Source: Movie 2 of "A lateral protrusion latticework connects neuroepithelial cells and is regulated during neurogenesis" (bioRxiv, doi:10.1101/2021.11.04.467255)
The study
The authors electroporate the chick neural tube in ovo at stages HH10-12 so that only scattered cells are labelled. At HH17-18 they cut the neural tube open, embed it as an explant, and film the apical (lumen-facing) ends of the cells, called endfeet, en face, to describe their surface dynamics and cytoskeleton.

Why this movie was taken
It is part of the basic description of the apical cell membrane; no drug or mutant protein is mentioned for it. Cells express pm-eGFP, a plasma membrane marker, and F-tractin-mKate2, an actin cytoskeleton marker. Left panel: green, taken to be membrane. Middle: magenta, taken to be actin. Right: merge. The colour assignment is inferred from the fluorophores. Frames are maximum intensity projections of deconvolved widefield stacks, usually 10 sections 0.5 µm apart, taken every 8 s; the printed clock (min:s) runs from 00:00 to 10:00. No scale bar is visible.

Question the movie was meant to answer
How does the membrane at the apical surface change shape over time, and how is actin distributed relative to it?

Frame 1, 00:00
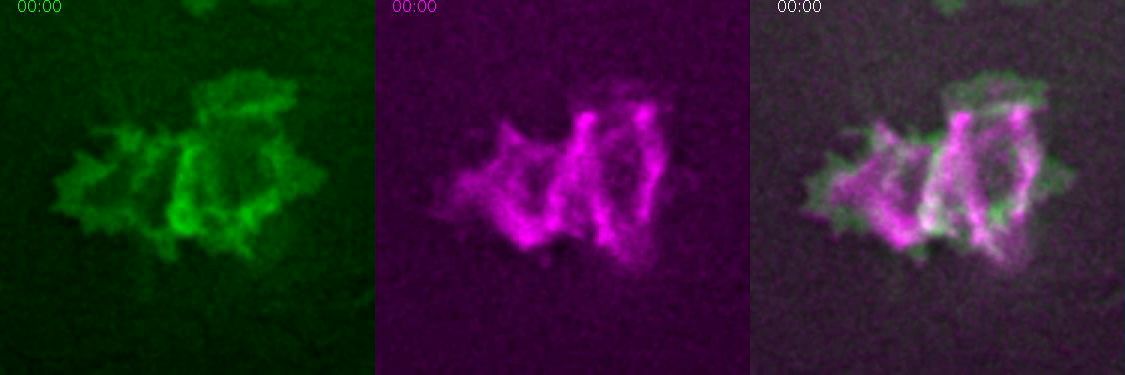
Neuroepithelial cells of the embryonic spinal cord are elongated progenitors that span the wall of the neural tube, each ending in a small apical endfoot facing the lumen. In neuroepithelia generally, N-cadherin-based adherens junctions ring each endfoot and anchor an actomyosin cable that holds neighbours together and sets apical tension (PMC5653239). Inside that ring lies the free apical membrane. Whether this membrane stays within the junctional outline or reaches over neighbours is hard to see when every cell is labelled, so sparse expression of pm-eGFP and F-tractin is what makes it visible here.

A small cluster of probably two or three adjoining endfeet is labelled, surrounded by unlabelled neighbours. F-tractin is concentrated in thick cables that partly enclose dimmer interiors, with bright spots at some corners, as expected of junctional actin and cell vertices, though no junction marker confirms this. The membrane reaches further: ragged, pointed or sheet-like lobes marked by pm-eGFP extend past the cables. The broad upper lobe carries a dim F-tractin haze, the far right one almost none. Some endfeet therefore probably already spread thin protrusions over neighbouring apical surfaces, although a projection cannot establish their height, and protrusions passing below the junctions are not excluded. Whether these lobes are moving requires later frames.

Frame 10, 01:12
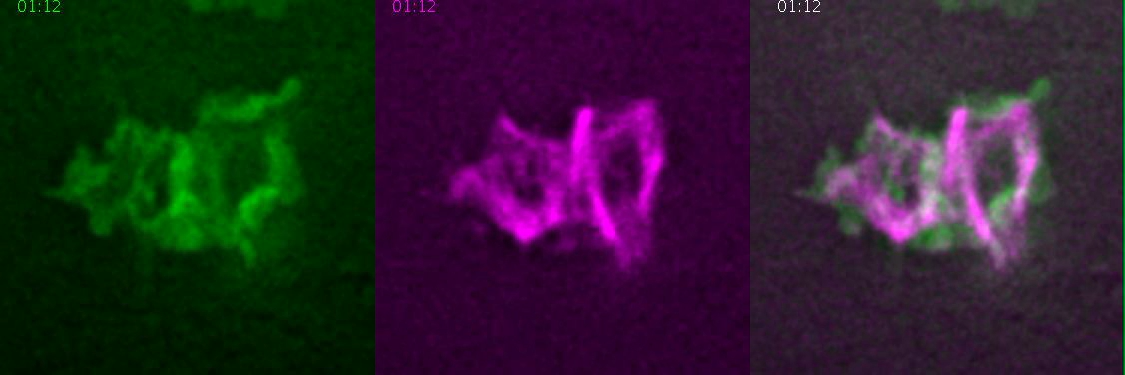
The free apical membrane is remodelling within tens of seconds while the actin cables beneath it largely hold their arrangement, so the protrusions behave as a dynamic layer on a more stable frame. The broad upper lobe shrinks progressively: it loses about a quarter of its area in the first 16 s and over half by 01:12, leaving a rim and a slender arm at the right endfoot's outer upper corner. The far right lobe is briefly stable, then recedes from about 00:24 to a short, rounded margin by 01:04. Meanwhile the left endfoot's margin changes from ragged points to rounder lobes with a fine spike, and from about 01:04 membrane bulges out along the lower edge between the cables. A pm-eGFP punctum also appears inside the left endfoot by 00:24 and dims by 01:12, possibly a vesicle or small fold.

F-tractin haze fills the upper lobe and fades as the lobe withdraws, and a trace enters the far right one, so they are not actin-free. Sparse, fast-turning-over actin probably drives these sheets, as in lamellipodia elsewhere, but filament turnover is not resolved. Because the lobes shrink on different schedules while other edges advance, local control is more likely than whole-endfoot contraction.

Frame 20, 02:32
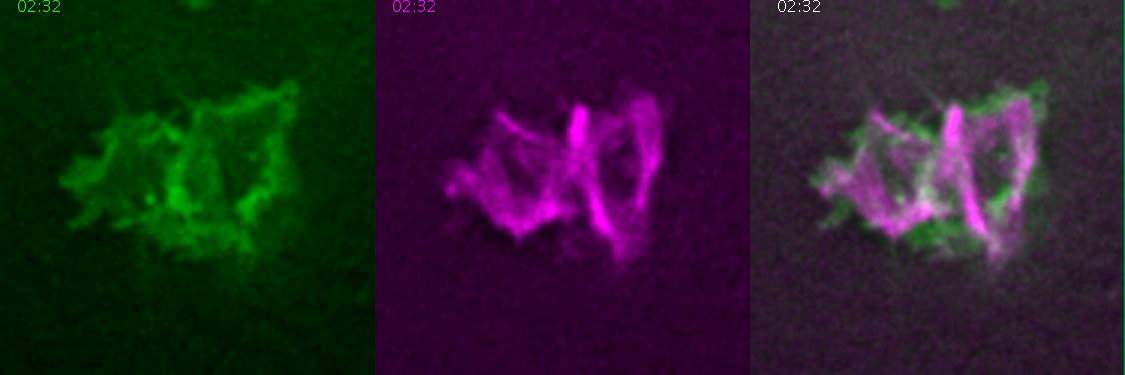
The endfeet have shifted from broad lobes to a tighter, frayed edge over much of their outline, as if protrusions are now being renewed in small pieces. The left endfoot's fine spike is gone by about 01:52 and its rounded lobes shorten. From about 02:00–02:08, thin pm-eGFP spikes appear along its upper edge. The right endfoot's upper band thins into a nearly continuous rim, while its far right margin remains close to the cable. These spikes could be filopodia-like, or folds left by retracting sheets. One stretch does the opposite: membrane between the two endfeet's lower corners spreads outward, covering about half as much area again by 02:24 and turning streaky. Protrusion therefore has not stopped, but moved elsewhere on the perimeter.

Actin inside the left endfoot also rearranges while the main cables stay in place. F-tractin weakens in its inner strand and concentrates at the lower corner nearest the central cable around 02:16. This suggests a labile medial network between steadier, probably junctional bundles, though slight focus shifts could contribute. A few pm-eGFP puncta appear inside the endfeet by 02:32, possibly vesicles or small folds.

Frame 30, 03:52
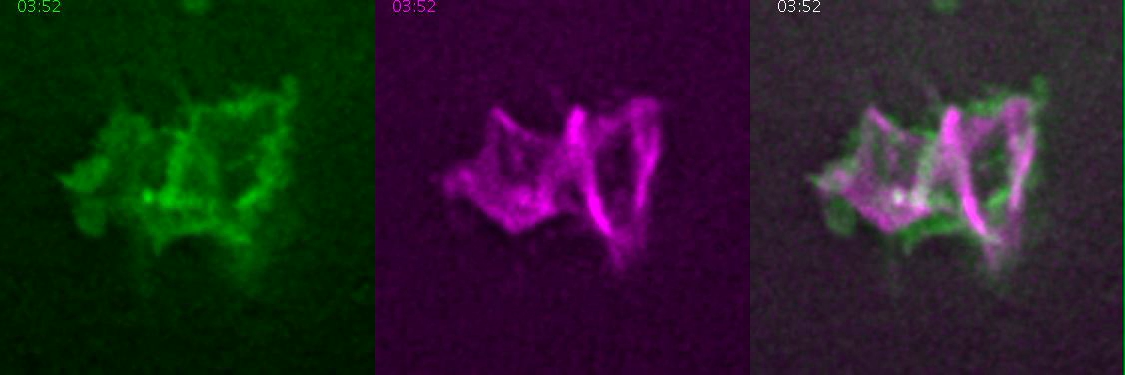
The left endfoot is again making a broad protrusion, so the frayed, tight edge seen earlier was a pause there rather than a lasting retreat. From about 03:12 its outer lower margin swells, and by 03:52 it carries a rounded pm-eGFP lobe beside a pointed tip, while its upper margin fills into a smoother sheet. The round lobe has little detectable F-tractin. It could be a bleb pushed out by cortical pressure, or a thin lamella whose sparse actin falls below detection; its later behaviour may help separate these. Over the same interval the membrane between the two endfeet's lower corners withdraws, leaving a concave, pm-eGFP-rich edge, so one stretch retreats as another advances. A pm-eGFP line also crosses the right endfoot's interior from 03:12 to about 03:36, probably a transient apical fold.

The main cables keep their positions, but actin between them keeps reorganising. F-tractin at the left endfoot's lower corner loses its sharp focus and spreads across the lower interior, while F-tractin in the right endfoot's upper interior reaches a small peak around 03:36–03:44, supporting a labile medial network. A pm-eGFP punctum persists near the left endfoot's lower interior, and by 03:52 it overlaps an F-tractin spot, possibly an actin-rich fold, microvillus or endocytic site.

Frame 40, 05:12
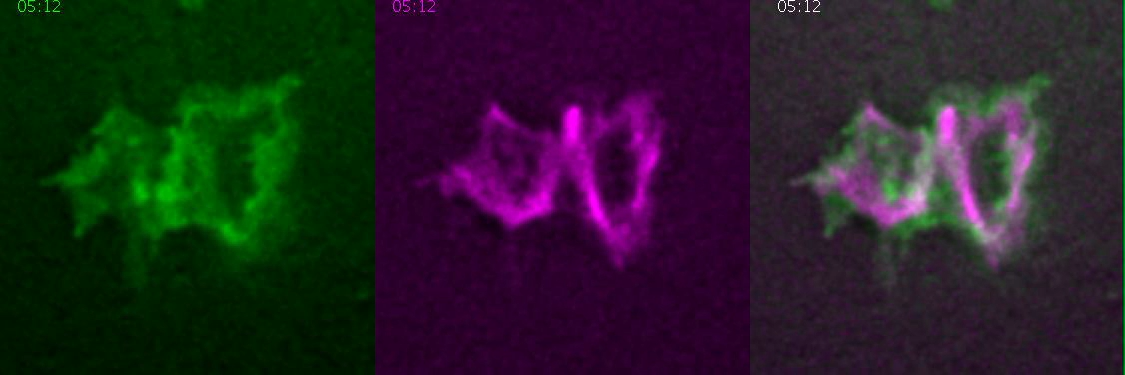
The left endfoot reshapes its rounded lobe instead of simply pulling it back. The lobe lengthens by 04:16, becomes angular by 04:48 and is a pointed flap by 05:12, while the neighbouring tip draws out into a fine spike containing faint F-tractin. A bleb would more typically stay round and retract, so this favours a thin, actin-supported sheet with filopodia-like extensions, although a collapsing bleb could also leave folds. The right endfoot is protruding again too: its far right margin swells around 04:16–04:40 and partly falls back, and from about 04:56 a faint membrane veil with little F-tractin spreads over its upper edge.

Inside the left endfoot, F-tractin thins slightly in the lower interior and gathers into a sharper band along the lower edge, probably because medial filaments disassemble or are drawn toward the junctional bundle. The central cable barely changes. The left punctum's F-tractin overlap has gone by 04:08 while its pm-eGFP persists, so any actin association was brief or a chance overlap in projection. In the right endfoot, the thick pm-eGFP band along the inner lower side, present since the opening, condenses to a compact spot by about 04:56, as a relaxing fold would.

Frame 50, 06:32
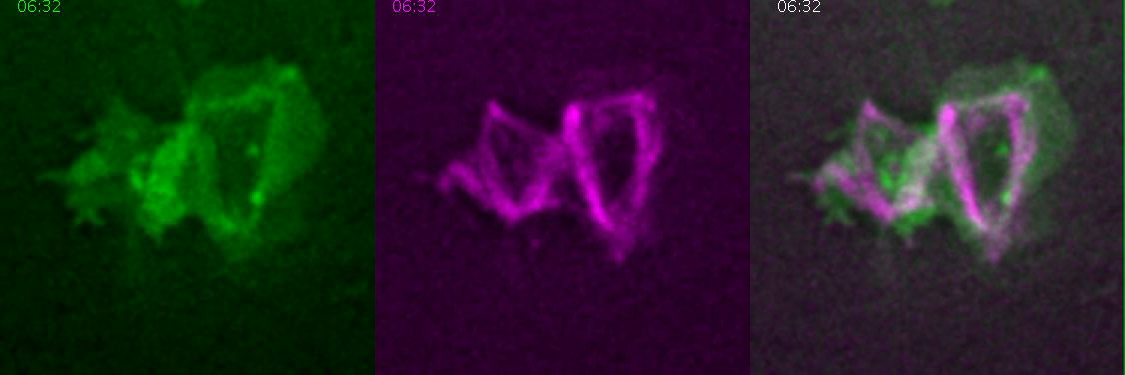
The right endfoot now spreads a broad, smooth-edged sheet well beyond its actin ring, turning the faint veil of 05:12 into its largest protrusion since the opening. The upper and far right parts widen together from about 05:20–05:28. The upper part forms a full dome by 06:00–06:08, then fades and flattens slightly, while the far right part is still widening at 06:32. Neighbouring stretches can therefore start together but stop separately, probably through local actin assembly. F-tractin haze rises in the upper sheet as it advances, which suits a thin lamella, probably lying over unlabelled neighbours; the far right sheet shows only a trace.

The ring keeps nearly the same width while its upper strand sharpens into a straight bundle joining two corners and F-tractin thins in the interior behind it, so the sheet is not simply squeezed out by apical constriction. The left endfoot meanwhile breaks its pointed flap into short fingers, and its F-tractin narrows into thinner bands. Its pm-eGFP punctum has lengthened into a short, F-tractin-poor rod, perhaps a fold or the primary cilium these cells extend from the apical membrane (PMC7252506). The right endfoot's lower punctum persists, joined by another from 06:24.

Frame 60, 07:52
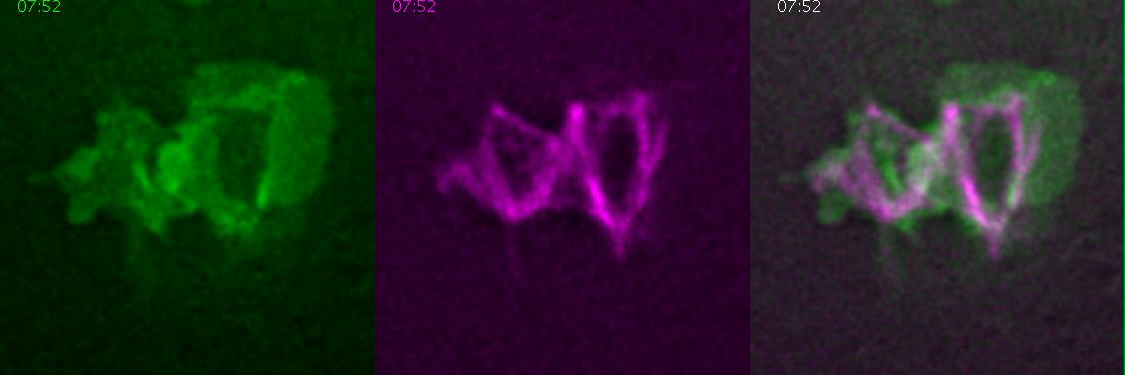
The right endfoot is sustaining its sheet by repairing and extending local stretches of edge. The upper lobe bulges again by 06:48–06:56, so its earlier flattening was a pause. From about 07:04 to 07:36 the sheet partly withdraws: the upper lobe loses about two fifths of its area, the far right lobe about a tenth, and the margin between them pulls back most, exposing a short pm-eGFP finger at the corner, perhaps a filopodium or a fold left by the retracting sheet. By 07:52 membrane has filled this notch and the far right lobe is wider than before, while the upper lobe has recovered only partly. Neighbouring stretches thus sometimes advance or withdraw together. Renewed actin assembly probably drives the recovery, though F-tractin in the far right lobe is near background.

The actin ring keeps its overall position. From about 06:48 its right side looks split into thinner strands, and by 07:52 its upper strand weakens, perhaps from bundle loosening or a slight focus shift. The lower pm-eGFP punctum stretches into a streak along this side, favouring a membrane fold over a vesicle; the upper punctum is gone by 06:48. The left endfoot's short fingers give way to rounder lobes, while its outer spike lasts to about 07:28 and is faint by 07:52.

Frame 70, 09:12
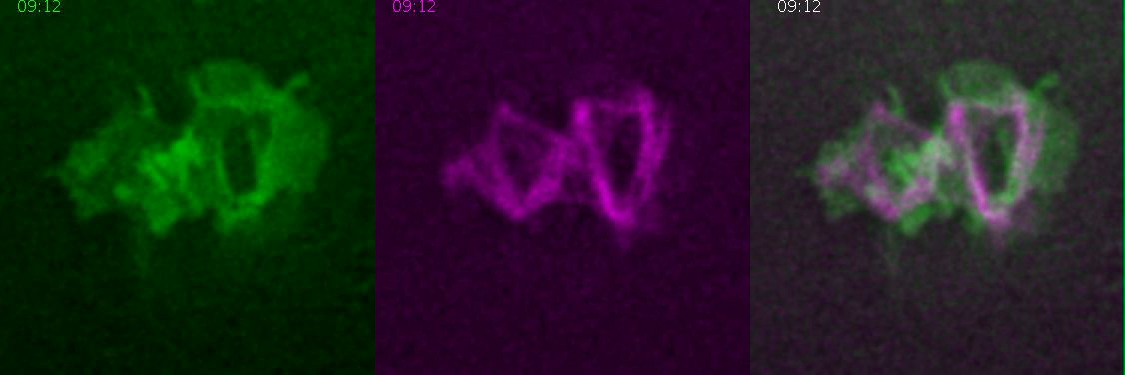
The right endfoot's sheet stops growing and begins to break up. Its far right lobe is widest around 08:16–08:32, then loses nearly a third of its area by 09:12, and the upper dome narrows. Withdrawal is most complete where the two lobes meet: the pm-eGFP-rich spot at that corner, where a finger was exposed at 07:28, becomes a finger again by 08:48 as the membrane on either side draws back, and by 09:12 a deep notch separates dome and lobe. The finger returns at the same site and its tip stays close to the old margin, so it is probably a standing fold, retraction fibre or corner process left by the sheet, rather than a newly advancing filopodium. It contains little detectable F-tractin.

The actin ring keeps its form, and the paired strands on its right side persist through most of the interval, making a momentary focus shift less likely. Membrane brightens along that side's inner edge, perhaps folding as the sheet retreats. The left endfoot remains active: membrane ruffles gather near the central cable from 08:48, and a thin spike stands on its upper margin from about 09:04.

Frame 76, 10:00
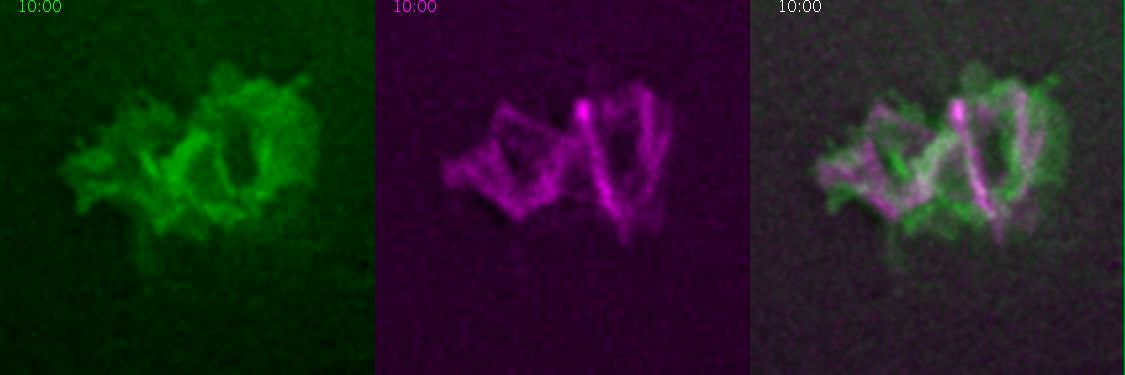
The right endfoot ends the movie withdrawing its sheet. The upper dome becomes ragged by 09:36 and only a small rounded knob projects there at 10:00, while the far right lobe stays broad until about 09:36, then narrows and frays. Membrane brightens along the ring's inner right side and at its outer upper corner, probably as the sheet folds back, while the corner finger's tip hardly moves, supporting an anchored fold, retraction fibre or standing process. The knob could be a remnant or a new bleb. At the same time, membrane spreads again between the two endfeet's lower corners from about 09:20, roughly doubling in area by 10:00, so protrusive activity moves rather than stops.

In the left endfoot, ruffles near the central cable merge into a smoother oblique pm-eGFP band beside a separate F-tractin-poor rod, suggesting apical folds rearranging or, for the rod, a primary cilium. F-tractin is dimmer everywhere by now, as expected of bleaching. Beyond that, the ring's upper strand loses its straight form and F-tractin reappears in the interior behind it, while the cable on its left side stays strong, so even the ring is not uniformly stable.

Over ten minutes, these endfeet repeatedly extend and retract actin-poor membrane beyond a longer-lived, probably junctional actin frame, with mostly local control, although neighbouring stretches sometimes move together.

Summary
Neuroepithelial endfeet combine a long-lived actin frame, probably built on adherens junctions, with a free apical membrane that extends and withdraws beyond it. At 00:00 the labelled endfeet already carried ragged lobes outside their F-tractin cables. The right endfoot's upper lobe lost over half its area by 01:12 and its far right lobe withdrew between about 00:24 and 01:04. By 02:32 most of the outline was a tighter, frayed edge, although membrane between the two endfeet's lower corners had spread; it withdrew by 03:52 and spread again from 09:20. The left endfoot grew a rounded lobe (from 03:12), which became a pointed flap with a fine spike by 05:12 and later broke into fingers and lobes. The right endfoot swelled briefly at 04:16–04:40, launched a faint veil from about 04:56, and widened it into a broad sheet from about 05:20. The sheet partly withdrew and recovered around 07:04–07:52, was widest at about 07:52–08:32, was notched at 09:12 and was mostly withdrawing by 10:00. The main cables kept their overall layout while finer F-tractin strands between them came and went. Local actin assembly and membrane folding probably drive these changes, but neither process was measured directly.

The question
The movie answers the descriptive question clearly for these few endfeet, and only partly for mechanism. The apical membrane changes shape continuously, producing sheets, lobes and spikes that last from seconds to minutes, usually at different times around each endfoot (compare 00:00, 02:32, 07:52 and 10:00). F-tractin is concentrated in cables around each endfoot and in weaker strands inside them. It forms a dim haze in the right endfoot's upper sheets (00:00, 05:52) and the left spike (05:12), so protrusions are not all actin-free, but is near background in the far right sheet at 07:52. F-tractin brightness falls by about half over the movie, probably through bleaching, so weak actin is harder to detect late. Junctional identity, the height of the sheets and contact with unlabelled neighbours remain unproven. Later work describes the chick endfoot protrusions as actin-dependent (PMC11789279), but this movie does not test that.

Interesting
1. The right endfoot's far right sheet grew very wide with little F-tractin (06:32–08:32), while the ring kept its width. Sparse branched actin, poor or bleached probe, or pressure-driven spreading, as in blebs, which first lack filamentous actin (PMC3989058), could explain this. The observation is firm, the cause uncertain. Inhibiting Arp2/3 or myosin II, and imaging a second actin probe, would separate these.

2. One corner of the right endfoot carries a pm-eGFP arm, knob, spot or finger for most of the movie, from 00:16 to 10:00, and its tip hardly moves as sheets advance past it and withdraw (07:28, 08:48–10:00). It may be anchored at a neighbour's vertex, or be a standing lateral protrusion running between cells, like the slender arms in companion movies of this tissue. Confidence is moderate to low. Labelling neighbours in another colour with a junction marker, then cutting the finger by laser, would test attachment.

3. A faint process carrying membrane and F-tractin trails below the left endfoot from about 03:00, fades around 06:00–06:40, returns and is visible, in pm-eGFP at least, at 10:00. It could be a long filopodium reaching across neighbours, or an out-of-focus structure below the surface. Confidence is low. Confocal or lattice light-sheet stacks would show its depth and origin.

